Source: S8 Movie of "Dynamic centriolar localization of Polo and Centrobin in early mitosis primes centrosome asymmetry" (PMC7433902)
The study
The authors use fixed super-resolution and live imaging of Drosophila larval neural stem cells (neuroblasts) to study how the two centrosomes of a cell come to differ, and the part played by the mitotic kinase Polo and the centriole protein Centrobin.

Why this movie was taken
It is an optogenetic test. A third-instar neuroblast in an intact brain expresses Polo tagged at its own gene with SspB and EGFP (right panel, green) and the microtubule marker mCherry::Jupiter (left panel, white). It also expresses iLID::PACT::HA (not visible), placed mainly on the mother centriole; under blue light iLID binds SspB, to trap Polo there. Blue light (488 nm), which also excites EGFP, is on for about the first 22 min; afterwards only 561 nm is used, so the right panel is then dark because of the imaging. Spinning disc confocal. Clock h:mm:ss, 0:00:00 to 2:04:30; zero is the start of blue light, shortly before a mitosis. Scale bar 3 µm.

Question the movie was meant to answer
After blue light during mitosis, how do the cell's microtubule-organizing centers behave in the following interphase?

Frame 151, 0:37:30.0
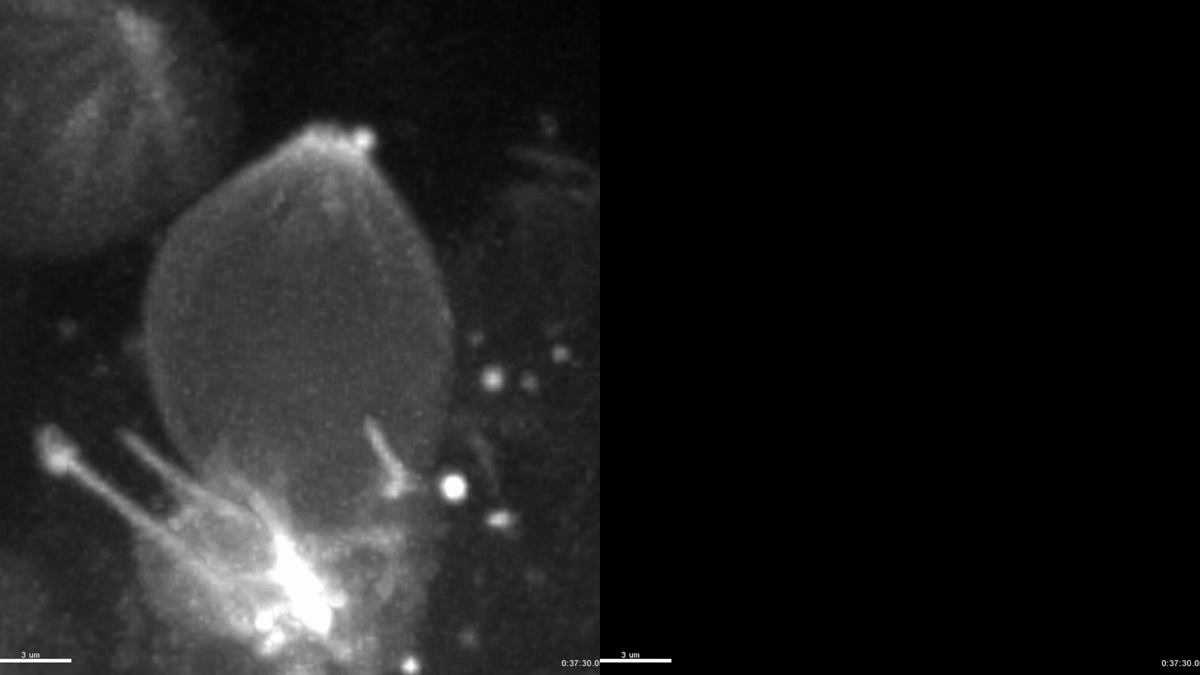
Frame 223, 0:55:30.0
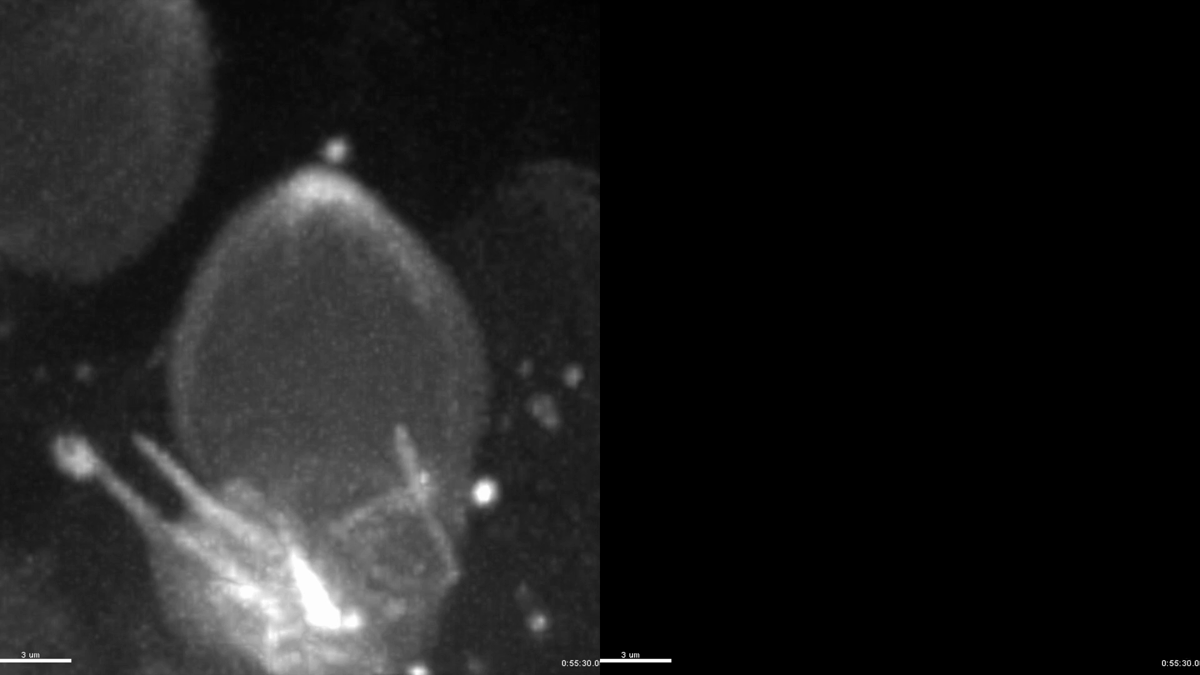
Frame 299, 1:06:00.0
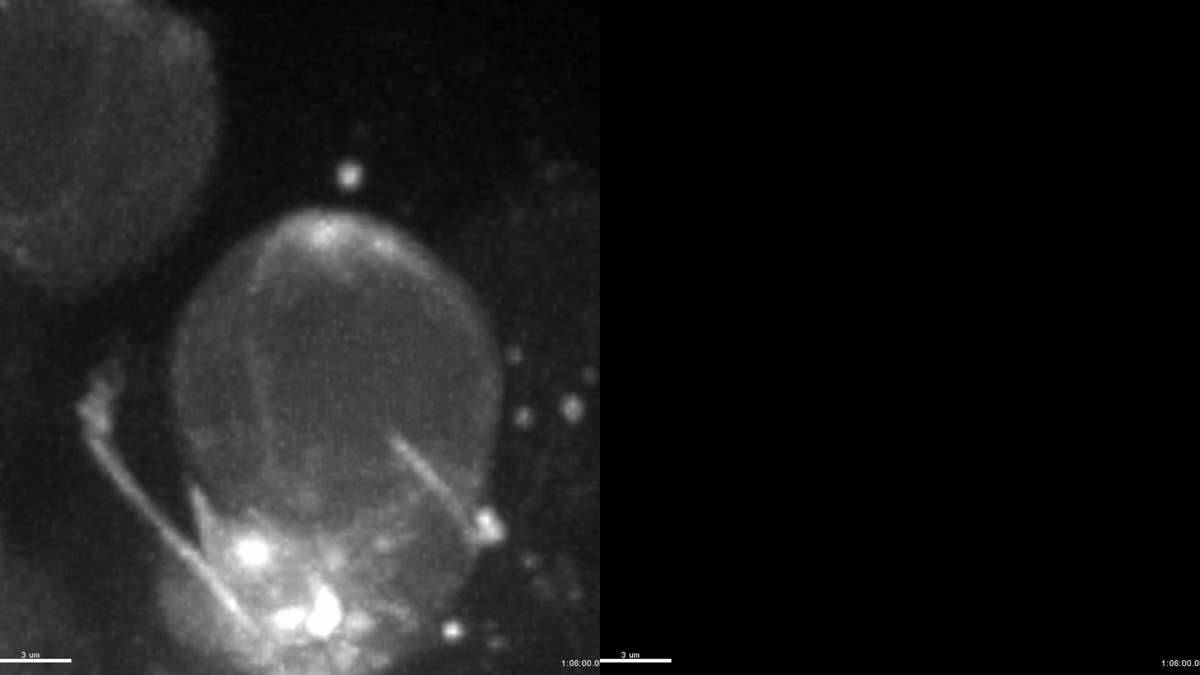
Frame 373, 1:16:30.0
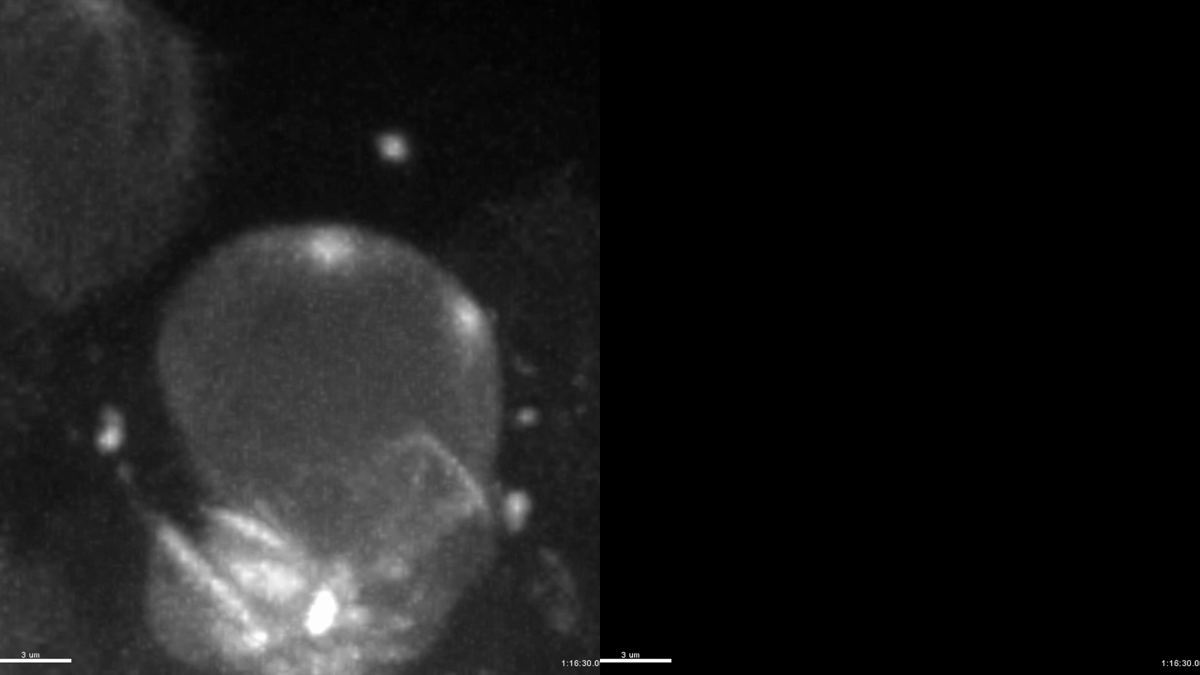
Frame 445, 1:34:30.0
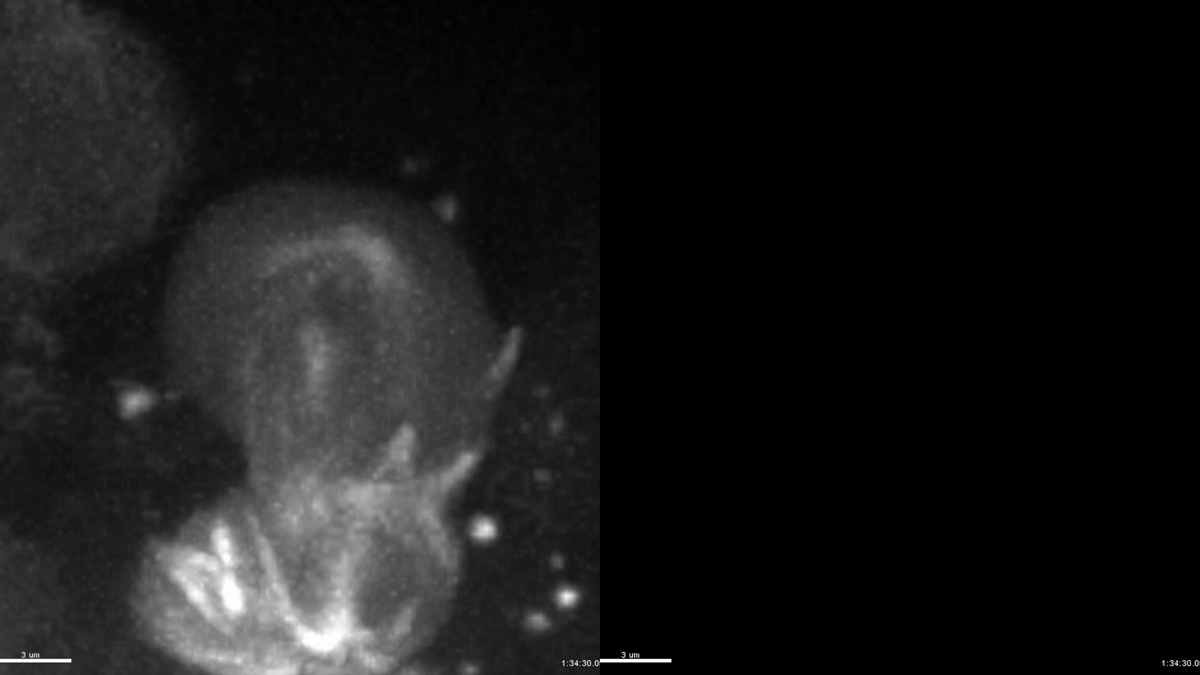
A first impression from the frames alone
Two MTOCs share the apex for about 45 min after anaphase, then part late; the one that leaves dims and recovers. Seen: one apical Jupiter cap until about 1:01, two nearly equal foci about 2 µm apart at 1:03, then one stays and the other slides down the flank, weakens to about a third and matches its partner by 1:16:30. Known: in wild type the centrosomes part early in interphase and the mother is silent while it moves. Inference: Polo held on the mother may do more than keep it active; retained pericentriolar material may glue both centrosomes to the apical cortex. Partial loss of that material could then license departure, making shedding a release switch as well as a silencing step. Early rematuration of a silent mother, or defocus during the dim phase, remains possible.

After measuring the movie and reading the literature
Two apical microtubule centers part late, one dimming
In one fly neural stem cell, after light-trapping of the kinase Polo during division, two microtubule centers separate at the cell's top only about 18 minutes before the next division, which the authors already report, and the one that leaves fades for several minutes before brightening again, which I did not find mentioned and whose cause is untested.

What cannot be tested comes first. After 0:22 this movie has no centriole, Polo or pericentriolar signal, its z-sampling is unknown, and it is the only optogenetic movie among the files. The cause of what follows is therefore untested, and the count is one cell and one event.

In a wild-type fly neuroblast the older centriole loses its microtubules soon after division and leaves the apex, while the daughter stays. In this cell, lit with blue light through one mitosis, the apex carries a single bright microtubule cap until about 1:01. Two foci of similar brightness are resolved at 1:02-1:03, 1.5-2.2 µm apart. One stays; the other slides along the right flank, reaching 5-6 µm by 1:10 and 8 µm by 1:18.

The moving focus dims. Its core signal above cytoplasm falls from 120 to 44-59, while its partner stays at 115-144 and cytoplasm at 61-63; it matches the partner at 1:16:30. Against nearby cortex the drop is closer to one half, and spill-over inflates the starting value. The arrow freezes at 1:06 and 1:15 are not elapsed time.

That two MTOCs shared the apex for the preceding 40 min is inference. Cap width argues neither way, because the next interphase is about as wide. Integrated cap signal roughly halves when the mover leaves, but the cap is also reshaping then.

Late apical parting is seen in 3 of 3 gain-of-function movies (S2, S6, S7) and in 0 of 2 control-type movies (S4, S5). The dim phase is seen in 0 of 2 (S6, S7) by eye; their 3-min steps make that weak.

The proposed glue-and-release switch has no direct test, and the order is awkward for it: the foci are apart at near-full brightness before the fall, and the focus pauses while dimmest. Recovery occurs about 5-7 min before mitosis, like basal maturation in this cell's first cycle, so it is probably prophase maturation. I favour a gain of activity not fully maintained after light-off (about 0.55). Against that, SspB::mCherry is released within about 2 min, so the 40-min persistence is itself unexplained. Defocus may contribute.

The source paper states the headline: the S8 legend says both MTOCs stay active and apical and split only 18 minutes before mitosis, and Fig 7A shows this cell. Activity and apical attachment are already linked, for example in PMC10074082. What is left is a transient dip in one cell.

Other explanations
1) PCM glue with shedding as a release switch (first reader), as a causal claim: about 0.12. For: the long slide coincides with the dip. Against: the foci are already 2.2 µm apart at near-full brightness (1:03:00-1:03:45) before the fall, though spill-over could hide an earlier loss; the focus pauses at 5-6 µm while dimmest and moves on as it brightens. Test needed: a PCM marker; not available.
2) Normal silent mother that split early and rematured near the apex: about 0.08. For: a silent centriole is invisible with Jupiter alone; 12% of unlit cells are not normally asymmetric; the broad cap before 1:02 is matched in the next interphase. Against: two bright foci emerge out of one cap and the cap loses about half its signal. Test needed: centriole label; not available.
3) Focus or geometry (the leaver passing partly out of the imaged slab, or spill-over inflating the early value) as the main cause of the dip: about 0.15. For: z-sampling and projection of this movie are unknown. Against: cytoplasm and stayer constant, nearby rim remains visible, the moving focus stays on the cortex. Test needed: z-stack; not available.
4) General late-interphase reorganisation of the apical microtubules making foci resolvable only now: about 0.10 as the main account of the split timing and of the cap signal falling; it does not explain the dip.

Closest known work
Nearest, opened: PMC7433902 (source): same cell, same late split and two active apical MTOCs. Left as new: only a transient dip and recovery of the leaving focus, in 1 cell, cause unknown. Also opened: PMC10074082 (EMBO Rep 2023): raised Spd2 makes both centrosomes lose activity and detach from the apical cortex; states that the active centrosome is attached via astral microtubules, and cites Lerit & Rusan 2013 and Singh 2014 for PLP and Bld10 shedding Polo and PCM from the mother. Same: activity loss goes with leaving the apex; differs: daughter centrosome, genetic, no light timing. Not opened: PMC3787375 (Lerit & Rusan 2013; id seen in that reference list; by its title, PLP inhibits interphase centrosomes to ensure segregation), a likely closer precedent for linking mother activity with position; PMC5823460 (PLP and centriole cohesion, abstract opening only).

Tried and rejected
Repeated frames (found; excluded from timing). Bleaching, display scaling and saturation as cause of the dip (cytoplasm and partner constant). Cap width as proof of two hidden MTOCs: came out against, since the next interphase is about as wide. Integrated cap signal as proof: supportive only, since the next interphase is as low as after departure and its MTOC number is unknown. Fixed-centre polar kymograph: the leaver is lost beyond about 60-80 degrees and the bead contaminates, so foci were followed by seeded positions from a peak finder and images. Some automatic FWHM values (beads at 0:31-0:54, frame 372) were discarded. No intensity measurement was made in the 3-min-step movies. No calls remained to do so at revision.

